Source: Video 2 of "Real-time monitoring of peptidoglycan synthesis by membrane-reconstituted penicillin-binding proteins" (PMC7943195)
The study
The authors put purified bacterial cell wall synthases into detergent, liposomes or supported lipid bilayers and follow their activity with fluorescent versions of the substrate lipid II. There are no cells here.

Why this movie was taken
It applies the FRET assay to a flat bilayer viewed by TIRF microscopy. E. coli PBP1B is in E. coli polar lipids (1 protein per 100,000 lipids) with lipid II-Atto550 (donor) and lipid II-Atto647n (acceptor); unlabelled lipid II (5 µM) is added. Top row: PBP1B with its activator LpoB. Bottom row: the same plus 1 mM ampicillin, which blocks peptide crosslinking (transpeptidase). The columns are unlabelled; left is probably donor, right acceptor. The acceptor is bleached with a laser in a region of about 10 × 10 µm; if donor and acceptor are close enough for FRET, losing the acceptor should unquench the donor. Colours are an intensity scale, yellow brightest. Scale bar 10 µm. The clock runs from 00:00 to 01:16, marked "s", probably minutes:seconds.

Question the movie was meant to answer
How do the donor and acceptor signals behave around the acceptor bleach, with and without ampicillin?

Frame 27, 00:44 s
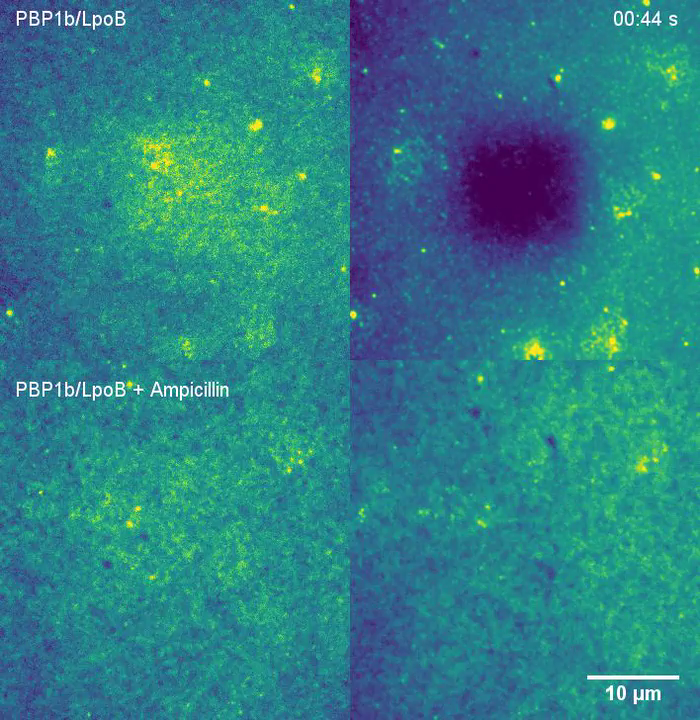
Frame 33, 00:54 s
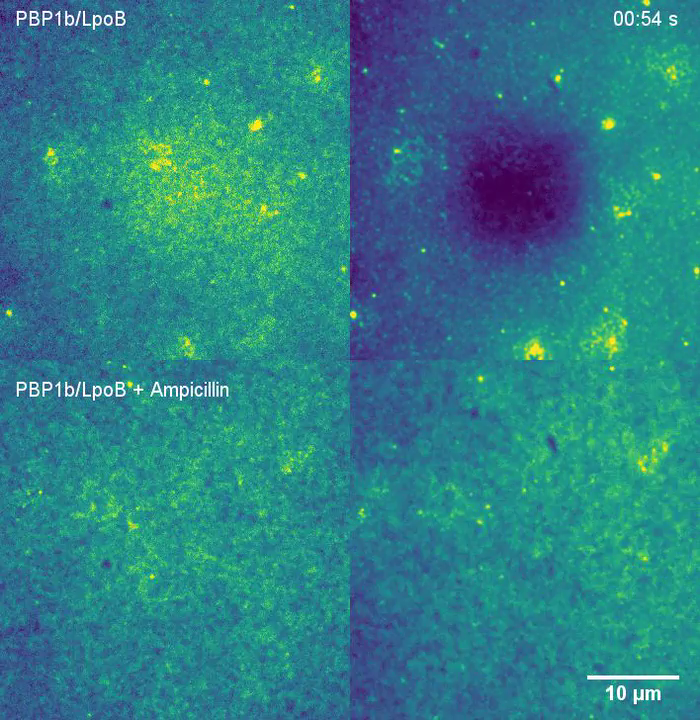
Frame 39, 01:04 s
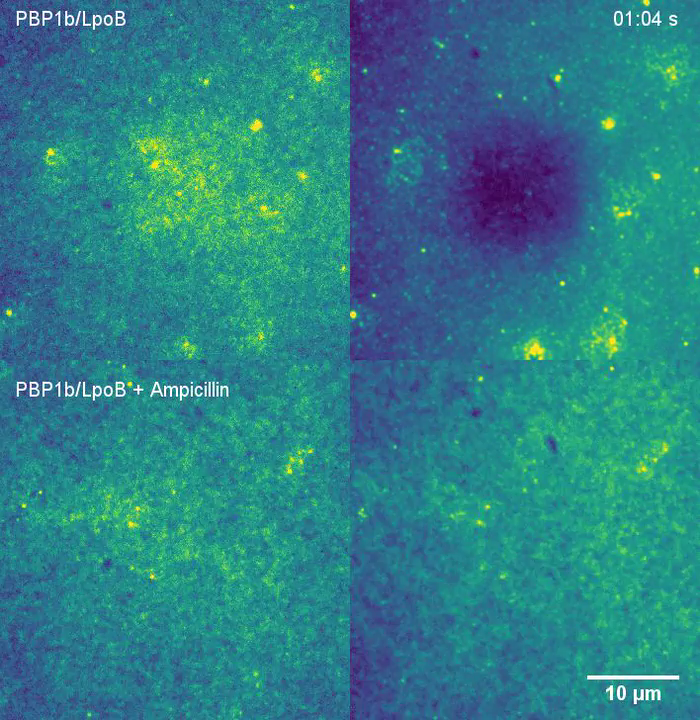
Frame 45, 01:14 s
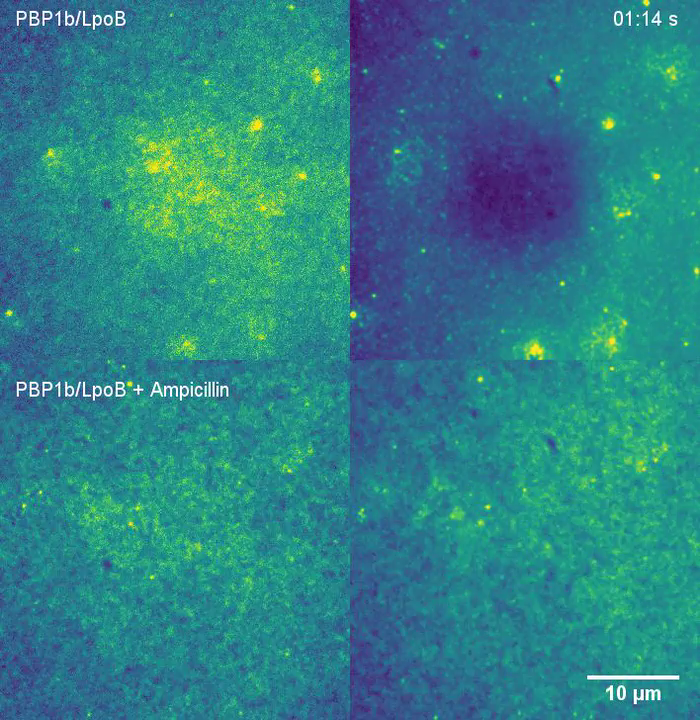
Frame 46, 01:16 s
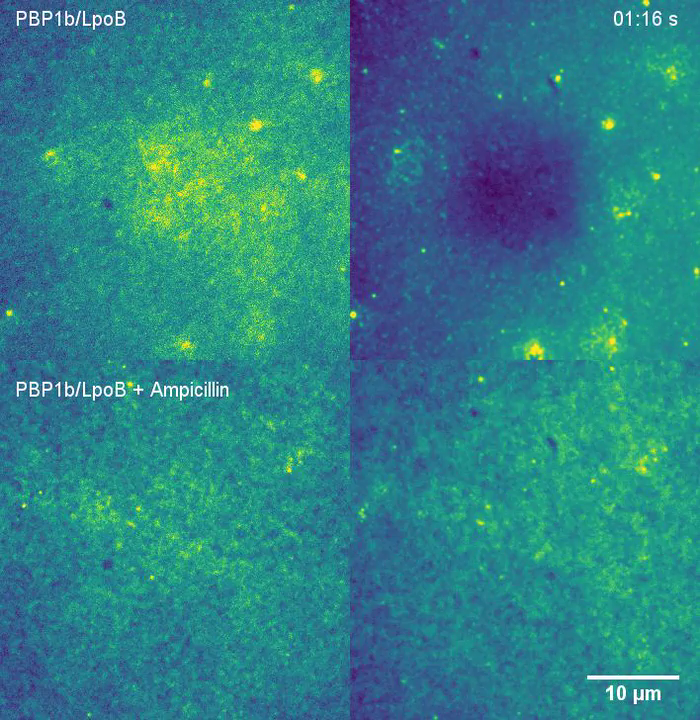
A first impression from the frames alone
The hole fills inside while part of its square outline survives, so one diffusion rate may not describe the crosslinked product. In the frames, the interior gains acceptor from about 50 s, yet a recognisable square step is still present at 60 to 76 s and its outer limits barely move. The notes fitted one diffusion coefficient of about 0.2 µm²/s, mainly from the slow filling of the centre. At that rate, free diffusion for 66 s should give an edge with a standard deviation of about 5 µm (square root of 2Dt), which would nearly erase the square. The surviving step therefore hints at two populations: pieces that drift in and a held fraction that keeps the bleached imprint. The held fraction could be large crosslinked sheets, product entangled with PBP1B, or labelled lipid stuck to the glass. Clipping at the dark end and the illumination gradient make the edge width uncertain.

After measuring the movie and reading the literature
Bleached square persists while its inside refills
In one artificial membrane making crosslinked cell wall, a bleached square refills inside but keeps a sharper border than simple one-speed spreading predicts; a stuck fraction, which the paper already reports, is one good explanation, but uniform refilling is not excluded.

What could not be tested comes first: there is one bleach per condition, no recovery endpoint, no raw data and no other movie with a bleach. The claim is about 1 of 1 uninhibited fields.

The reader saw a bleached square fill inside while keeping its outline, and suggested that one diffusion rate may not suffice. After removing eight repeated frames and inverting the colour scale, the interior leaves display clipping at about 45-55 s and rises while a steep border remains. The outer limits do move: depletion spreads 3-8 µm beyond the edge, so that part is wrong.

Simple diffusion at one rate fits poorly. It gives 0.24 µm²/s, too shallow an edge and a rate that drifts between time windows. A mobile part at about 0.6 µm²/s with about a quarter immobile does better in 4 of 4 halves, and synthetic data show the fit can tell the two apart.

A further test weakened the second half of that statement. Slow diffusion plus uniform refilling, with nothing immobile, predicts the held-out last 20 s better than the immobile model (4,108 against 4,406) and wins 2 of 4 held-out halves; the immobile model underpredicts the late core. Combining both is best, and at ordinary pedestals still calls for about 24% held material, but with mobile diffusion of 0.35-0.40 µm²/s. So 'not one simple rate' is well supported, a held fraction is likely, and its partner process is open.

The paper already measured both quantities: 0.67 ± 0.1 µm²/s and an immobile fraction of 18 ± 6% without ampicillin, using software chosen to separate immobile material. Fig 5 supplement 1B shows a faint square at 65 s. Published FRAP guidance warns that a single recovery time cannot separate diffusion from reversible photobleaching (PMC4936743).

The one detail not found there is the comparison within this movie. With ampicillin the square nearly vanishes by 60-76 s: core 0.905, ring 0.933, against 0.602 and 0.879 uninhibited. This implies 2-4% immobile, error 2-3 points, below the published 13%. It is one pair of fields, the ampicillin diffusion fit was poor and gave a lower D than published, and the paper's averages show no significant difference. It is a lead for a replicate, not a finding.

Whether large crosslinked sheets, trapped PBP1B or surface patches hold the material is untested. The main observation is largely ordinary and already covered by Fig 5.

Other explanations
(1) One Brownian population alone: fails late held-out frames and its D drifts from 0.23 to 0.13 between windows; about 5%. (2) One slow rate (0.10-0.15 µm²/s) plus uniform refilling at 0.007-0.008/s (exchange with solution, or reversible dark states), nothing immobile: not excluded, about 20%. Labelled lipid II was built into the membrane, which weighs against exchange; dark-state recovery is untested. (3) A broad spread of diffusion rates: cost 10,969 against 10,157; about 10%, and physically a relative of the best explanation. (4) Anomalous exponent: 13,536; disfavoured. A very slow second population (0.01 µm²/s) cannot be told from immobile. (5) Clipping, gradient and gamma: tested and do not remove the steep edge; pedestal matters at low values, which sit poorly with the raw profile in Fig 5 supplement 1A. (6) Laser damage fixing the square: no square remains with ampicillin, but doses are unknown and depth at 10 s is clipped in the uninhibited field, so this is only weakly against it. (7) Different membrane quality: the uninhibited field has more bright patches; the most textured 20% of blocks were masked; about 25% as the source of any held fraction.

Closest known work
Nearest: PMC7943195 (source, opened), same experiment, already reporting a mobile product plus an immobile fraction. Left as new: only the edge-shape check and the one-pair ampicillin contrast. PMC4936743 (passages opened): general FRAP guidance that incomplete convergence shows immobile molecules, and that one recovery time cannot separate diffusion, convection and reversible photobleaching, which is exactly the ambiguity met here; different molecules. PMC6650801 (abstract only): EGFR mobility by FCS and FRAP, an analogy. Searches on lipid II and nascent peptidoglycan mobility in planar membranes returned no other direct match.

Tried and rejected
Rejected: one rate alone; anomalous exponent. Not rejected: slow diffusion plus uniform refilling; immobile plus refilling (best); very slow second population; broad spread. Half-to-half prediction was mixed (mobile-plus-immobile beat refilling in 2 of 4) and is weak, since one half does not fix the far edge. Ampicillin whole-field fits were poor and replaced by template and core-minus-ring tests. Adding a square to the linear template test recovers it by construction, so it is not counted.

